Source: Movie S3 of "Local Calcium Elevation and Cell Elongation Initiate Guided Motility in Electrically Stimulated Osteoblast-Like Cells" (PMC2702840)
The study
The authors apply direct current electric fields of different strengths to two bone-forming cell types, primary rat calvarial osteoblasts and human SaOS-2 cells, and examine cell shape, migration, the cytoskeleton and intracellular calcium, with and without available calcium.

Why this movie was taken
It is part of the imaging of calcium within single cells during exposure to a strong field (14 V/cm according to the text). It shows calvarial osteoblasts from fetal rat, loaded with the calcium dye Fura-2 AM. The frames are in false colour representing the Fura-2 calcium signal; no colour scale is printed. Calcium imaging was done in a HEPES-buffered salt solution, normally containing 1.2 mM calcium chloride. Single panel. In these experiments the field was switched on about 30 s after recording began. The frame interval, scale and the sides of the image facing anode and cathode are not given. Many frames in the file are repeats.

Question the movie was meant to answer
Does intracellular calcium change in calvarial osteoblasts when the field is applied, and if so, when and where in the cell?

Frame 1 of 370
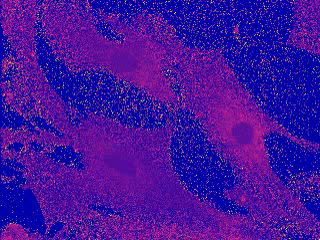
These are fetal rat calvarial osteoblasts, spread, flattened bone-forming cells that touch through broad lamellae and thin processes. At rest such cells typically hold cytosolic calcium near 100 nM, more than a thousandfold below the 1.2 mM normally present outside, by pumping it out across the plasma membrane and into the endoplasmic reticulum. That steep gradient lets a brief opening of membrane channels, or release from the reticulum, act as a signal to the cytoskeleton, adhesions and motility. Fura-2 reports the free calcium. The strong field should polarise each membrane, depolarising the cathode-facing side and hyperpolarising the other, so the experiment asks whether calcium then enters or is released, and whether it starts at one end.

Recording has just begun, so the field should still be off, and the cells appear to be at rest: three well-resolved osteoblasts share a similar, fairly even signal near the low end of the range, with no hot spot or wave. Their nuclei read lower than the surrounding cytoplasm, most sharply in the rounder nucleus of the right-hand cell. The slightly higher perinuclear zone may reflect real calcium or dye trapped in organelles. Thin cell margins hold little dye, so their speckle is ratio noise rather than local calcium sparks.

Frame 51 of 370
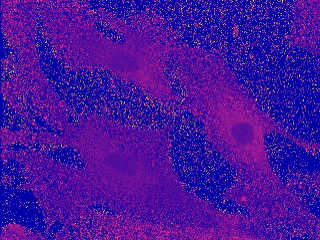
The osteoblasts hold their calcium steady through this interval: each of the three well-resolved cells keeps its own low cytoplasmic level, its darker nucleus and its perinuclear zone, and no cell shows a sustained rise, a travelling wave or a hot spot at one end. The slightly lower signal in the cytoplasm now is no larger than the flicker between neighbouring frames, so I would not read it as calcium being cleared.

Such constancy means that entry through leak channels and release from stores are being matched by the pumps, and that these cells are not oscillating spontaneously over this stretch, which makes a useful baseline for any later rise. Without a frame interval I cannot say whether the field is on yet. If this is still the first 30 s, the quiet is expected; if the field has started, it has not yet produced a detectable response. The cells' outlines also hold, with no retraction visible.

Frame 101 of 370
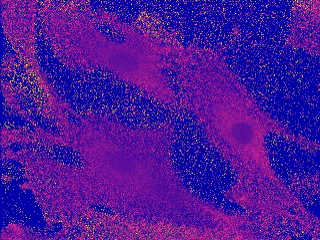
The osteoblasts stay at baseline through most of this interval, then show what may be the start of a calcium response in their thin margins. In the latest frame the Fura-2 ratio jumps abruptly in three places: along the neighbouring cell at the left edge, in a patch of the upper cell's outer lamella, and in the thin neighbour that lies beneath the large lower cell. All three exceed the earlier flicker and the smaller rise in background speckle. The perinuclear cytoplasm of the three main cells changes little, and their nuclei stay low, so there is no cell-wide rise in them yet.

If the rise is real, channel entry across the plasma membrane is a plausible source: thin lamellae have much membrane per volume, so a small influx raises calcium there first. Local store release is also possible. These margins hold little dye, however, and the patches are grainy and come from a single recorded image, so noise or slight cell movement between the two excitation exposures could contribute. Field onset would fit the suddenness, but neither its timing nor the cathode side can be established here.

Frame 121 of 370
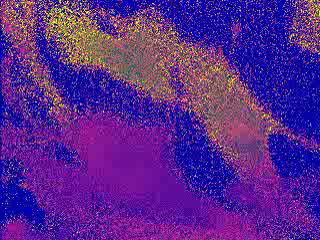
The osteoblasts are now mounting a large, sustained calcium response. In the upper and right-hand cells the Fura-2 signal climbs well beyond earlier flicker, supporting my reading that the marginal patches marked its start. It begins in the thin lamellae: the upper cell's far end and outer lobe and the right-hand cell's end touching the upper cell are high while both cell bodies lag. The rise then fills the upper cell and reaches the right-hand cell's nuclear region, leaving its far tip lower. The nuclei lose their dark contrast, as expected if calcium enters through nuclear pores, though compression blurs the front.

Field-triggered membrane entry is probable, perhaps amplified by store release. A gap-junction wave could help, but separate cells at the field's edges also rise, favouring a shared trigger. Similar starting ends in two cells hint at membrane polarisation, with anode and cathode unknown. Responses differ between cells: the large lower cell barely rises, and the thin neighbour below it is already losing most of its small early rise, so there entry or release was brief.

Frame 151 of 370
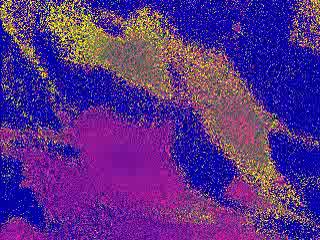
The calcium response completes its spread along the right-hand osteoblast and starts to recruit the lower cells. In the right-hand cell the high Fura-2 signal advances step by step past the nuclear region to the far tip, which was low at the start and is now among its highest parts. Thin geometry alone would have made that tip rise early, so its lag favours entry concentrated at the opposite end, followed by diffusion or regenerative store release. The signal does not fall behind the front, so influx and release are probably still outpacing the pumps. The nuclear region stays distinct and probably lower than its cytoplasm.

The large lower cell rises modestly around a still-low nucleus, and a brighter patch appears in its margin near the right-hand cell's tip. That could be contact-dependent spread or simply a later response to the field. At the left edge, the neighbour's broad faint lamella is reduced to a narrow bright strand; retraction is possible, but so is dye signal falling below detection.

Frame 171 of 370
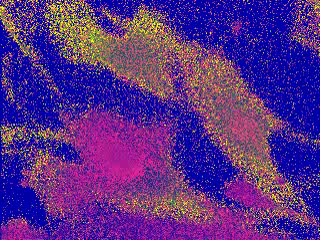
The large lower osteoblast, the late responder, now mounts its own strong calcium rise. It climbs slowly at first, then jumps near the end of the interval: the high Fura-2 signal spreads from the earlier margin patch along the lower lamella and inward toward the nucleus, whose dark contrast fades last. A slow climb followed by a jump suggests influx reaching a threshold for regenerative store release, though repeated frames make the true speed uncertain.

The lamella on this cell's opposite side rises too, so calcium probably enters or is released at several sites. Because this cell's main start lies at the end opposite to that in the upper two cells, my reading of a shared, field-polarised starting end is weakened. Contact with the right-hand cell's tip remains possible. The small cell body beside that tip brightened only slightly, about when the tip filled, and is already slipping back toward baseline, which argues against strong, indiscriminate relay.

The upper two cells stay high without clear recovery, so pumps have not yet overcome the calcium load.

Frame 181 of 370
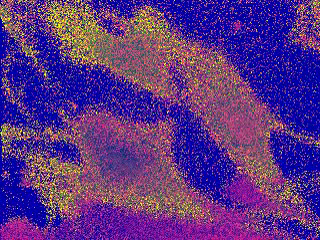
The large lower osteoblast now turns its regional calcium rise into a cell-wide one. The Fura-2 signal climbs abruptly in a single recorded step: the side lamella that had risen only partly is now about as high as the first margin, and the nuclear region lifts well above baseline while staying the lowest part of the cell. That centre-low gradient fits calcium arriving from the periphery and reaching the nucleus last, by diffusion through the pores. The near-simultaneous rise of cytoplasm on all sides is probably faster than diffusion from one margin, so distributed entry or regenerative store release is likely, though the frames cannot separate them.

The small cell beside the right-hand cell's tip and the neighbour beneath the lower cell are low despite apparent contact, so relay through junctions alone looks insufficient. The upper cell stays high. The right-hand cell has slipped a little, around its nucleus and along its body, which may be the first sign of pumps gaining. All the cells have also shifted slightly together since calcium rose; a common contraction or a stage drift could both do this. At the left edge, the narrow strand breaks up further, consistent with continuing retraction or dye loss.

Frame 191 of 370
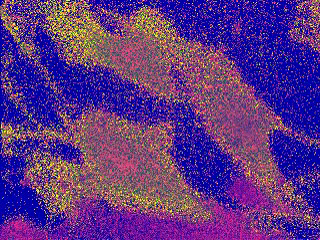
The lower osteoblast's calcium rise now reaches its nucleus, while the two cells that responded first may be starting to recover. In one recorded step the lower cell's nuclear region jumps from clearly low to much nearer the level of its cytoplasm, though it is still the lowest part, as expected for calcium equilibrating through nuclear pores after the cytoplasm has filled.

In the upper and right-hand cells, the Fura-2 signal slips modestly in the cell bodies, most clearly around the right-hand nucleus, while many of their thin margins stay high. Because the lower cell rises at the same moment, a lamp or focus drift common to the field is unlikely. Pumping into the perinuclear reticulum is probably beginning to exceed supply there, with entry perhaps continuing at the margins. In the right-hand cell this continues the slip seen a step earlier; in the upper cell one step cannot establish a lasting decline.

The small cell at the right-hand cell's tip and the neighbour below both stay low after their slight, brief rises, so the cells differ in sensitivity as well as timing.

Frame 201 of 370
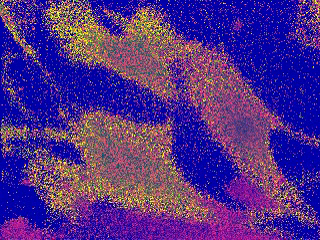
The lower osteoblast now holds its calcium high throughout. Its nuclear region, the last to fill, rises a little further, but the signal still grades upward from the nucleus to the margins, as it did a step earlier. Calcium has therefore entered the nucleus without fully levelling with the periphery, which fits influx or store release at the margins still keeping pace with the pumps.

The two early responders now diverge. The right-hand cell's signal falls further from its peak around a more distinct nuclear region, which reads slightly below its cytoplasm, while its far tip stays high. That fits pumping in the cell body with entry probably persisting at the thin ends. The upper cell's body has not kept falling and is if anything slightly higher, so the recovery I suggested there was premature. Opposite trends argue for cell-by-cell regulation rather than lamp drift.

The small cell at the right-hand tip and the neighbour below remain low. At the left edge, the neighbour's lamella is now mostly thin strands, but retraction still cannot be separated from dye falling below detection.

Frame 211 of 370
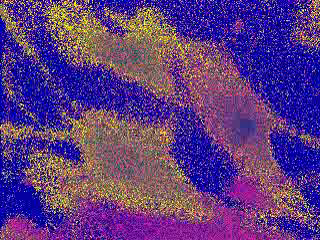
The lower and upper osteoblasts hold their calcium high, while the right-hand cell keeps declining. The lower cell's nuclear region edges up under still higher margins, and the upper cell's body also stays high or rises slightly. In the right-hand cell the Fura-2 signal has fallen a little at every recording since the lower cell began its main rise, both in the nucleus and along the body, while its ends remain higher. Coarse compression sharpens the nucleus's outline here, but the steady sequence is too consistent to be noise, so pumps are probably clearing that cell body slowly.

A plateau this persistent in the other two points to continuing entry, because store release alone usually fades as pumps export the calcium. If these cells are 50 to 100 µm long, as is typical, 14 V/cm could shift the membrane potential at their ends by several tens of millivolts. That is enough to gate channels or alter calcium's driving force, and probably too little for gross electroporation. Dye saturation could also flatten the peak.

The small cell at the right-hand tip and the neighbour below still stay low, so exposure to the field alone does not guarantee a sustained response.

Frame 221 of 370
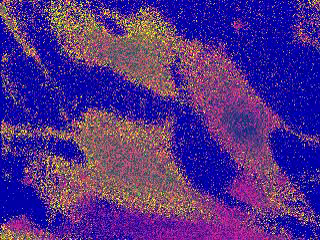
The right-hand osteoblast, one of the first to respond, continues the clearest decline. Its Fura-2 signal has fallen well below its peak along much of the body, leaving the higher speckle mainly at its thin far tip and its contact with the upper cell. Its round nucleus is now distinct across its full outline and reads lower than the cytoplasm around it, as if calcium is draining back out through the pores while pumps clear the cell, though it is still well above its resting level.

The lower cell stays high through its body. The upper cell holds its signal around the nucleus and in its outer lobe but dims along the half away from the right-hand cell, so the plateau may be ending region by region as well as cell by cell. One step cannot show whether that loss will last.

The neighbour below and the small cell at the tip show no clear rise. A grainy high patch appears at the lower left corner, possibly a late responder. The left-edge strand looks narrower, consistent with retraction or dye loss.

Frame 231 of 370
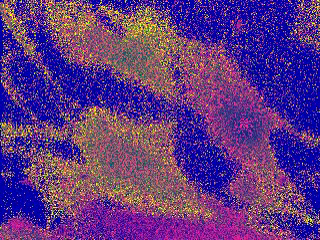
The calcium response reaches another cell while the early responders keep losing signal. The small osteoblast beside the right-hand cell's tip, so far near baseline, shifts in one recorded step to the mixed signal of the responding cells. I was therefore too quick to treat it as a non-responder: it may simply have a higher threshold or a longer delay. Calcium relay from the tip is possible, but that tip has been high for a long time, so a slow build-up within the small cell is at least as likely.

The upper cell's body probably begins to decline away from its contact with the right-hand cell, while its outer margin stays high, as the right-hand cell's ends did. Pumps may be gaining in the body while entry persists at the edges. The right-hand nucleus develops a distinct centre, but whether that is lower or higher is unclear without a scale.

The lower cell holds its plateau, and the neighbour below shows no clear rise. Fine strands reappear at the left edge as noise increases everywhere, so dye near detection explains their earlier loss better than retraction.

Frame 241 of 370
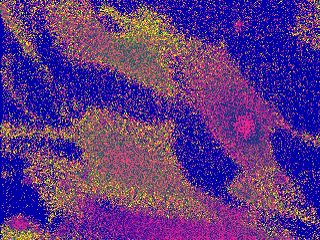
Decline and recruitment now run side by side. The small osteoblast at the right-hand cell's tip keeps rising, its Fura-2 signal now resembling the high margins, which confirms it as a late responder. Meanwhile the right-hand cell continues to lose signal: the centre of its nuclear region grows into a sharp patch that reads lower than the cytoplasm around it. Calcium is probably leaving through the pores as pumps clear the cytoplasm, though the nucleus is still well above its resting level.

The lower osteoblast probably begins the same decline, because its central region shifts while its margins stay high. The upper cell's far half also falls further, while the part near its contact with the right-hand cell holds. Centre-first loss in the right-hand and lower cells fits reticulum pumping around the nucleus with entry persisting at thin edges, though noisy margins exaggerate the contrast.

A high patch shows beside the low, rounded cell body in the lower left corner; it was weak in the last note. The cells' slow common shift may have brought it into view already high, so the timing of a response there remains tentative. The neighbour below still shows no clear rise.

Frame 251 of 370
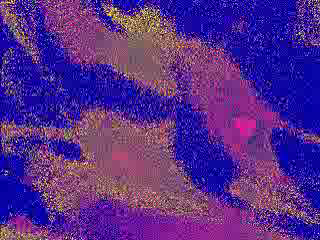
The responding osteoblasts probably continue their slow, cell-by-cell decline, with no new cell recruited. The right-hand cell is furthest along: its Fura-2 signal now approaches that of the low neighbour below through much of the body, and its nuclear centre stands out more sharply, while its contact with the upper cell and its far tip keep a more mixed signal. The upper cell shifts the same way, mainly in its body at the end away from that contact, and the lower cell develops a small distinct patch near its centre, perhaps its nucleus beginning to follow. Pumps would then be gaining ground around the nuclei while entry persists at the edges.

Compression has smoothed this frame into blocks, so the finer shifts and the lower cell's patch are tentative. The small cell at the tip stays high, and the neighbour below still shows no clear rise.

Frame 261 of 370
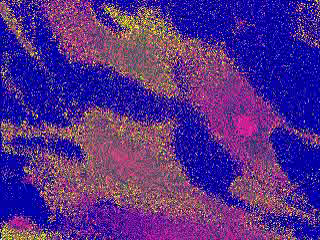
The lower osteoblast keeps declining slowly from the middle outward, and this sharper frame supports its part in the recovery. The patch I called tentative is still there and now grades smoothly into a broader central zone, while the margins keep a high, mixed Fura-2 signal. The right-hand cell barely changes around its distinct, lower nucleus, as if pumping and entry there are coming back into balance above the resting level. The upper cell still holds more signal near its contact with that cell than at its far end. Pumps and reticulum uptake are probably gaining in the lower cell's body while entry persists at its edges.

The thin neighbour below may now be joining in: its end near the small cell lifts above its earlier level while its far part stays low. A local late entry or a slow relay from the small cell beside it could do this, but the image refresh makes it tentative.

At the left edge, the neighbour's remaining signal now forms narrow oblique strands. They resemble retraction fibres, so retraction is again plausible, though faint dye could look the same.

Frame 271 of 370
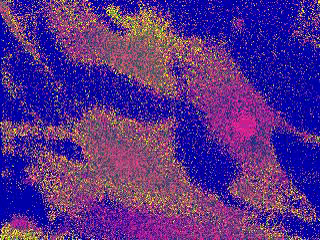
The osteoblasts that responded early change little, while the thin neighbour below continues a late calcium rise. Its Fura-2 signal climbs again at the end near the small cell and now extends a short way along the cell, while its far part stays low. Because the lower cell falls or holds in the same step, image refresh alone does not explain it. This neighbour may need a longer build-up than the others, or may be receiving a slow relay through its contacts at that end.

The upper cell's body moves slightly further toward the level seen in the lower cell's centre, so pumps and reticulum uptake are probably still edging ahead of entry there. Its far end regains a mixed signal, but so little that I would not call this a second rise.

The lower cell keeps its broad central zone, but the sharp patch inside it dissolves on refresh. Its fine outline was therefore partly compression, and it does not locate the nucleus. The right-hand cell's distinct, lower nucleus persists, while its far tip and the adjoining small cell stay high. At the left edge, the thin strands persist amid new speckle, leaving retraction unresolved.

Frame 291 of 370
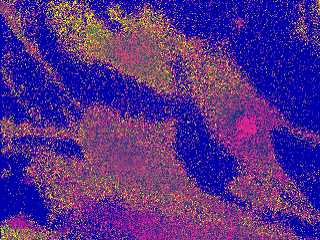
The upper and right-hand osteoblasts now mount a second calcium rise, so their decline was not a one-way recovery. The upper cell's far end jumps first, to a strongly high Fura-2 signal that persists and extends toward the body. The right-hand cell is still low at that point. Its end touching the upper cell then climbs, and the rise reaches the near side of its nucleus, which keeps its own distinct, lower level.

The right-hand cell starts at the same end as in its first response, suggesting lasting local entry or a sensitive store-release site there. Partly refilled reticulum could release again as a slow oscillation, though renewed entry alone is possible. Relay across the contact is less obvious, because the upper cell rises at its opposite end.

The neighbour below holds its late rise at the end near the small cell, with the raised zone reaching about half its visible length, while the small cell itself begins to fall. The lower cell meanwhile loses high signal from its margins and its centre shifts, declining further. These opposite trends argue against lamp drift and show that each cell sets its own balance of supply and pumping.

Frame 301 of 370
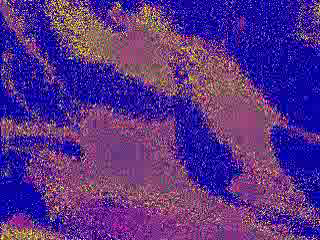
The right-hand osteoblast's second calcium rise now probably passes its nucleus and continues toward the far tip. The nuclear region, sharply distinct in the last note, takes on nearly the same Fura-2 level as the surrounding cytoplasm, and the body beyond it shifts the same way. The order is again contact end, nucleus, then far side, as in the first response, which supports a persistent entry or release site at that end. Loss of the nuclear contrast as the rise arrives also fits the nucleus having been lower and refilling through its pores. Heavy compression smooths this frame into blocks, so the front's exact position and the completeness of nuclear filling are uncertain.

The upper cell keeps its far end high, but its body does not clearly follow, so its second rise may remain regional. The lower cell's centre declines further without joining the second rise, consistent with independent timing. The neighbour below stays high at the end near the small cell and edges up further along, so its late response is still spreading slowly.

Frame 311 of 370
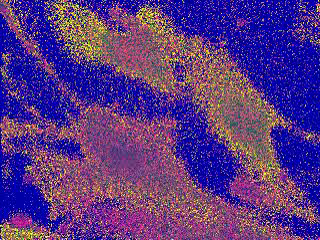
The right-hand osteoblast's second calcium rise is now cell-wide. Its high, mixed Fura-2 signal extends from the contact end through the nuclear region and along the margins toward the far tip, and the nucleus is hard to tell from the cytoplasm. The whole image sharpens at this step, so the apparent suddenness is unreliable, but the lower cell's centre does not shift in the same way, which argues for a real rise. Renewed entry, probably boosted by release from refilled reticulum, would again be outpacing the pumps.

The upper cell keeps its far end high, and the edges of its body rise partly around a lower centre, so its second response is spreading less completely. The lower cell keeps a shifted centre that survives the sharpening, so a real nuclear or perinuclear difference is likely.

The thin neighbour below is now raised along most of its visible length, completing a slow spread that began at its end near the small cell. The small cell goes the other way: it has lost much of its signal, although both the neighbour and the right-hand tip beside it are raised. A neighbour's rise is therefore not simply relayed to it.

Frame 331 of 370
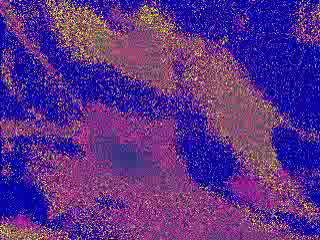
The lower osteoblast is clearing its calcium, but has not returned to rest. The high Fura-2 signal drains from its margins until nucleus and nearby cytoplasm read about the same, at a level still far above the start. The distinct centre appears before the final, heavily compressed frame, so only its blocky outline is artefact, but it marks a uniform nuclear signal rather than one clearly below the cytoplasm. Entry has probably fallen enough for export and reticulum uptake to win at the margins too, so the margin-to-nucleus gradient has flattened.

The neighbour below has meanwhile become as high as the lower cell, so the two look alike because one has fallen and the other has risen. The right-hand cell's second rise has probably passed its peak: its edges lose high signal, though the body stays well above the lower cell and its nucleus remains indistinct. The upper cell's far end stays highest, while its body slips back, so its second rise remains regional. The small cell at the right-hand tip falls further, confirming its decline.

Because margins dim in every one of these responders, dye loss or compression may contribute, but the unequal falls still point to separate recoveries.

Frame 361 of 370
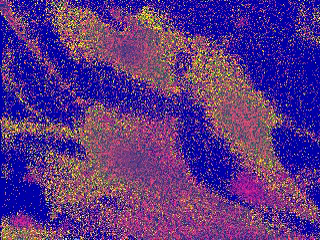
The lower osteoblast starts a second calcium rise, so its partial recovery was only a trough. Its nucleus stays low at first while the Fura-2 signal climbs in the thin process at its left side and the adjoining lamella. The rise then grades inward, lifting the nuclear region, while the side toward the right-hand cell lags. This again fits entry or store release at the periphery followed by filling of the nucleus, perhaps once the reticulum had partly refilled.

This cell's first rise began mainly at the opposite side, so its start site is not fixed. All three second rises, however, begin at ends facing the same way, which revives field-polarised entry as a possibility, with anode and cathode still unknown. The neighbour below does not fit that rule: its slow rise began at the opposite end, and it now stays raised along its length.

Meanwhile the upper cell's centre falls and a low, probably nuclear, region reappears, while the right-hand cell holds its second plateau through body and nucleus. The small cell at its tip remains low. These different courses favour slow, out-of-phase changes in each cell over lamp drift.

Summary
Osteoblasts keep resting calcium low by balancing leak and store release against pumps, so entry or release can act as a signal. Times are frame numbers; the file holds about 37 recorded images, each shown for ten frames, with no interval given. The three main cells stayed at baseline, with dark nuclei, through most of frames 1–101. Thin margins and the neighbour below brightened at 101, briefly in that neighbour, and by 121 the upper and right-hand cells were high. The right-hand cell filled from its contact end, past its nucleus, to its far tip by 151. The lower cell followed from its margins at 171, its nucleus filling last and peaking near 211. The right-hand cell declined steadily from about 161 to a trough above rest near 251–281; the upper cell's far half fell from about 221. The small cell at the right-hand tip rose strongly at 231–241 and had fallen far by 331. The neighbour below rose slowly from one end from about 261 and was raised along its length by 311. Second rises began in the upper and right-hand cells at 281–291 and in the lower cell by 361. Continuing entry, probably with store release, would explain the long plateaus; unequal pumping and store refilling could explain the separate timing.

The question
Partly answered. Calcium clearly changes: frames 1 and 51 show rest, 121–201 show large rises in several cells, and frame 361 shows them still elevated. The first rises in the main cells begin in thin lamellae or cell ends. In the lower cell the nucleus fills last (171–191), but in the right-hand cell the front passes the nucleus (121) before reaching the far tip (151). The lower cell and the neighbour below start mainly from the opposite end to the upper two, so no single starting side holds throughout. The movie does not mark field onset, include an unstimulated control or identify the electrodes. A rise after a quiet baseline fits the field as trigger, but cause, delay in seconds, cathode or anode origin, and entry versus release remain unproven. The companion movie's caption states a cathode-first rise for SaOS-2 cells; that cannot be tested here.

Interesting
1. Three cells rise a second time, out of phase (281–361), the upper one only regionally. This could be slow oscillation through store refilling, or renewed entry. I am fairly confident of the second rises, but not of rhythm. Test: record longer, with unstimulated controls, adding thapsigargin or removing external calcium after the first rise.

2. The right-hand cell starts twice at the same end (121, 291), the lower cell's main start changes sides, and the neighbour below, after a small early flicker, responds far later than the rest. Fixed channel or store clusters and unequal thresholds may compete with field polarity. The order is moderately certain, the cause speculative. Test: reverse the field in the same cells with fast, brighter calcium imaging, and block gap junctions to exclude relay.

3. As calcium rises, the left-edge neighbour's broad lamella becomes narrow strands (from 151), and all the cells shift slowly the same way, by about 4% of the image height by the end, after no movement at baseline. Calcium-driven contraction could do both; the companion transmitted-light movie's caption reports contraction of these cells toward the anode. Dye loss and stage drift remain equally possible. Confidence is low. Test: image a membrane label and fixed beads alongside calcium, with and without a myosin inhibitor.

